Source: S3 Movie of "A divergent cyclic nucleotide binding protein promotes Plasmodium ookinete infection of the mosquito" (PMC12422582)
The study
The authors delete or truncate CBP-O in this rodent malaria parasite and test what it does in the ookinete, the crescent-shaped stage that forms in the mosquito after a blood meal and must enter the midgut wall.

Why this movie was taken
It is the wild-type control for the motility assay, a magnified view paired with a similar movie of the mutant lacking CBP-O. Ookinetes were grown in culture for 24 h, purified on a magnetic column, mixed 1:1 with Matrigel (a 3D gel), sealed under a coverslip and kept at 21°C for 30 min before filming with a 40X objective. Single greyscale panel; the cells look fluorescent, but the channel and label are not stated for this movie (parental lines used in the study include one constitutively expressing red fluorescent protein). The methods give one image every 20 s for 15 min, which fits the 45 frames. No clock or scale bar is visible.

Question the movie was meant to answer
Do wild-type ookinetes move in the gel, and if so, what is the form of their movement?

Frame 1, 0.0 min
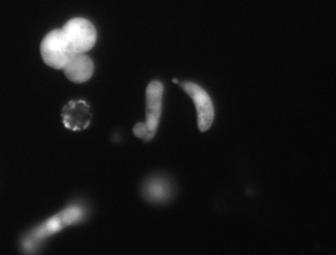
The ookinete is the malaria parasite's invasive form in the mosquito, a polarised cell that must glide out of the blood meal and into the midgut wall. From other work, its apical end secretes adhesins such as CTRP from micronemes. An actin-myosin motor, held between the plasma membrane and the inner membrane complex, drives these adhesins rearward, so the cell advances without cilia or crawling protrusions. Subpellicular microtubules help keep it curved and stiff, and cGMP and calcium signalling sustain motility. As CBP-O is a predicted cyclic nucleotide-binding protein, this wild-type control asks what normal gliding looks like in a 3D gel.

The culture is a mix of stages. One parasite is a mature-looking crescent, tapering to a thin end with a small bead, possibly shed membrane or residual material. Its neighbour is a rod with a round body at one end, either an attached cell or the remnant of a zygote still converting, as in a retort. A third elongated cell lies partly out of the focal plane, so the parasites sit at different depths. The clustered spheres are probably unconverted female gametes or zygotes; the cell with a speckled rim may be degenerating. Shape alone cannot show which cells are gliding, or which end leads.

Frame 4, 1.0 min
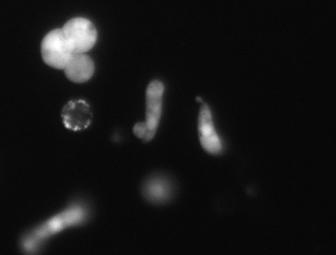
The crescent-shaped ookinete is gliding, and its blunt end leads, so that end is the apical pole and the thin end with its bead is the rear. It advances about half a body length in the minute. Taking a typical ookinete length of 10-12 µm, that is roughly 5 µm/min, in the range reported for this stage. The spherical cells hold their positions, so this is active motility rather than gel drift. The trailing bead stays attached, fitting a remnant of the zygote or membrane carried behind.

The cell's curve flattens, then reverses to the opposite side as it advances. A stiff, curved cell rolling about its long axis would look like this, so it is probably corkscrewing, with adhesins pulled rearward along a slanted path; active bending is not excluded. Its advance shortens with each step, through slowing or a turn into depth.

The rod with the round body does not travel, and the deeper elongated cell barely shifts, so motility differs among these wild-type cells.

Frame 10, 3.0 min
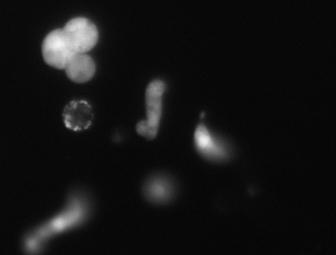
The gliding ookinete is steering out of the focal plane, so its path is three-dimensional. Its apical half swings aside and blurs while the rear stays fairly sharp, and the body looks shorter because it is now tilted. This favours the turn into depth suggested earlier, though some slowing remains possible. The rear and its bead still follow the front, covering about a quarter of a body length in two minutes, but this projected distance underestimates the true path. The focus cannot show whether the cell is going up or down.

A stiff, curved cell driven along a slanted motor track would be expected to follow a helix through the gel, and this turn fits one. No full rotation is visible yet.

The deeper elongated cell stays largely in place, but its more blurred end swings and its body bends more, so it may be rolling slowly. The rod shows only a slight change in pose, with its round body shifting closer against it, and the spheres barely move.

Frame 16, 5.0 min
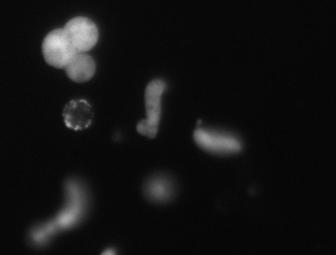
The leading ookinete is now pivoting more than travelling. Its rear stays almost in place while its front sweeps round and sharpens, and the body lengthens in projection, so the cell is levelling out towards the focal plane. The bright rear spot fades as the body flattens, suggesting it was partly a steep segment seen along its depth. The dive has therefore not continued. Reorientation with little advance could mean weak rear adhesion release or gel resistance, and a helical turn remains possible, but no full rotation is shown.

The deeper elongated cell is gliding slowly, which revises the earlier view that it was largely rolling in place: its blurred front advances, its bend sharpens and its narrow rear follows by a fraction of a body length. A bright cell end also enters from beyond the field over about a minute, probably another motile ookinete. The rod and spheres hold position, so gel flow does not explain these movements.

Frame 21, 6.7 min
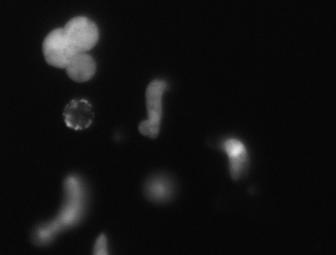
The leading ookinete has resumed gliding after its near-stationary spell, so that was a pause within a 3D turn rather than lasting failure to release its rear. It barely moves at first, then its front sharpens and within about 20 s hooks to one side. The front then extends more slowly along the new heading while the rear and its bead fade out of focus. The bright elbow is probably a steep segment seen along its depth, not a local rise in label.

Its curve now faces the opposite side, a second reversal that strengthens the corkscrew interpretation: a curved cell rolling as it advances. The elbow stays nearly fixed while the body shifts past it, so the cell may also be bending through a gap in the gel.

The incoming ookinete pushes further into view, tapered end first, then slows. The deeper cell creeps forward, its front coming closer to focus, while the rod and spheres essentially stay put.

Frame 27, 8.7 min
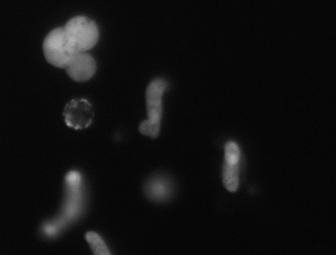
The leading ookinete is coming out of its turn and gliding along the new heading. Its front comes into focus and advances about a quarter of a body length, swinging slightly to one side and then across to the other. Its true rear, a faint blurred stub still lying across the old heading beside the bend, is drawn in by roughly a tenth. The cell is thus being pulled through the turn, and the larger gain at the front probably combines travel with the body levelling out. The hook has become a nearly straight profile, as expected if a curved, stiff cell rolls until its curve is seen edge-on, although unbending is also possible. The bright spot dims by more than the general bleaching but persists and shifts with the body, so overlap in depth may not be its only cause.

The incoming ookinete swings its front sideways by about one cell width with little advance, and its tip changes from tapered to blunt, suggesting a turn with some tilt or roll. The deeper cell's rear draws forward while its opposite end brightens in place, probably steepening in depth.

The rod and spheres stay put, so these turns are driven by the individual cells.

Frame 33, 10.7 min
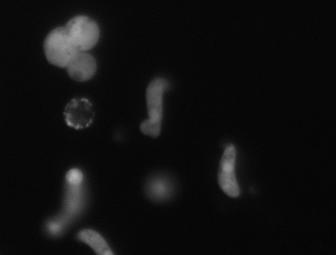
The leading ookinete is now rolling more than advancing. Over two minutes its nearly straight profile opens steadily into a crescent, while its leading end gains only about a tenth of a body length. The front and most of the body stay in focus as the blurred rear tip is drawn in behind. The bend opens on the side opposite to the one it held in the hook, the third change of side since the start. A stiff, curved cell passing edge-on and continuing to rotate about its long axis would do this, as corkscrew gliding predicts, although active bending remains possible. Its bright spot persists in this level body, at about 1.6 times the typical body brightness, having reached about twice when the body was steeply tilted. It is therefore probably an internal region richer in fluorophore, perhaps around the nucleus, with overlap in depth adding to it.

The incoming ookinete edges further into view throughout, and its front swings aside as its body curves more strongly, so it too is turning as it glides. The deeper cell's rear edges inward while its front barely advances but sharpens, consistent with slow travel along depth. The rod and spheres show only slight common drift.

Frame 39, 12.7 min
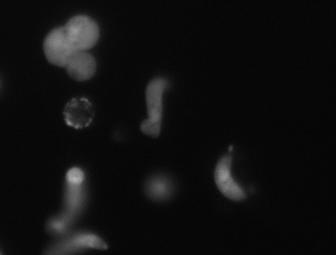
The incoming ookinete is now the faster glider, following a curved path that dives or climbs out of focus. After a slow start, its front arcs back and blurs, advancing more than half a body length in about two minutes, while its narrow rear enters the field along the same curve. A pointed rear behind a blunt front fits normal ookinete polarity, so the earlier tapered look of its front was probably tilt.

The crescent-shaped ookinete is still mostly rolling. Its curve deepens, its front moves ahead by only about a tenth of a body length, and its rear bead comes back into focus. The bead confirms which end trails and has stayed attached through every turn. The combination of rotation and slow advance fits corkscrew gliding by a stiff crescent, although active bending could add to the deepening curve.

The deeper cell draws its blurred rear slightly inward while its sharp front scarcely moves, so it is probably steepening. The rod and spheres stay put, so the gel is stable.

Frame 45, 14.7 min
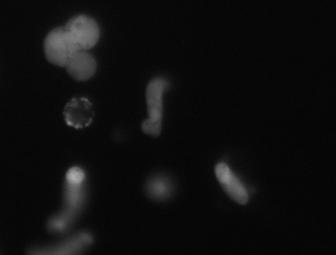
The crescent-shaped ookinete keeps rolling while hardly advancing. Its curve flattens steadily until the body is almost straight, its front shifts by about a tenth of a body length, and its rear bead blurs, swings in toward the body and nearly disappears. The rear has therefore turned into depth. The profile has gone from straight to crescent and back to straight in about six minutes, as expected if a stiff, curved cell makes about half a turn about its long axis. With the earlier changes of side, this makes roughly one and a half turns, the first full one taking about eight minutes (about 0.5 to 9 min). That is slow beside the mean of 1.6 min per loop reported for wild-type ookinetes in Matrigel (PMC4286792). Rolling back or flexing could look similar, because focus does not show which way the rear went.

The incoming ookinete glides on and out of focus, its rear following the body's curved path by roughly a quarter of a body length, fastest in the first 40 s.

The deeper cell barely changes, and the rod and spheres stay put. Some wild-type ookinetes in this gel thus glide along turning, three-dimensional paths at uneven speed, probably by a corkscrew motion whose handedness cannot be read from one focal plane.

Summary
Ookinetes glide using an actin-myosin motor that, from other work, pulls secreted adhesins rearward beneath a stiff, curved pellicle. In this gel they moved at uneven speed. The crescent-shaped cell, blunt end leading, covered about half a body length in the first minute, then turned into depth by 3.0 min. It pivoted almost in place around 5.0 min and swung onto a new heading at 6.0-6.7 min. Its bend changed side near 0.5, 5.6 and 9 min, then flattened again by 14.7 min, so it was probably rolling throughout, about one and a half turns in all. Its net projected displacement was roughly one and a half body lengths. A second ookinete began to enter at about 4 min and followed a curved path, fastest around 11-13 min. A deeper, bent cell drew its rear forward by about half a body length until about 12 min, while its front stayed in place from about 8 min and brightened, probably because it turned to travel along depth. The rod and spheres shifted only slightly, so gel drift does not explain the gliding.

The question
Yes, wild-type ookinetes move in the gel; the movie answers this part clearly. Displacement of the crescent-shaped cell between 0.0 and 3.0 min shows it, as does the incoming cell between about 4 and 14.7 min, against nearly stationary spheres. The form of movement is answered in large part: gliding along turning, three-dimensional paths, with the bend swinging from side to side as expected for a stiff crescent that corkscrews. One full cycle is seen (about 0.5-9 min), during which the cell advances about nine-tenths of a body length, or roughly 10 µm for a typical ookinete. That is close to the 12.6 µm mean pitch reported in Matrigel, but its eight minutes per turn is far slower than the reported 1.6 min (PMC4286792). Active bending or rolling back could look similar in one focal plane. Handedness is not resolved here; in other work wild-type ookinetes follow left-handed helices (PMC4286792). With few motile cells, and no mutant in this movie, it cannot show CBP-O's role.

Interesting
1. The crescent-shaped cell advanced about 0.45 body length in each of its first two half turns, but under 0.3 in the last (9-14.7 min). Rolling may be loosely coupled to forward travel, perhaps through weaker adhesion or gel resistance; stationary rotation has been described in ookinetes (PMC4286792), but hidden travel in depth is possible. Confidence: moderate for rolling, low for uncoupling. Fast volumetric imaging with a surface mark, in gels of different stiffness, would test it.

2. The rod did not travel, but its round body drew closer against it between 0.0 and 14.7 min while its opposite end blurred. It could be a retort absorbing its remaining zygote body, with motility not yet switched on, or simply a slowly tilting cell. Confidence: low. Filming for hours in 3D with a maturation marker would separate these.

3. A bright spot persisted in the crescent-shaped cell even when its body was level (10.7 min), brightened further when the body tilted, and has counterparts in the deeper and incoming cells. It may mark fluorophore-rich cytoplasm near the nucleus, or a thicker region, with overlap in depth adding to it. Confidence: moderate that it is internal, low on identity. A DNA dye with confocal sections would test it.

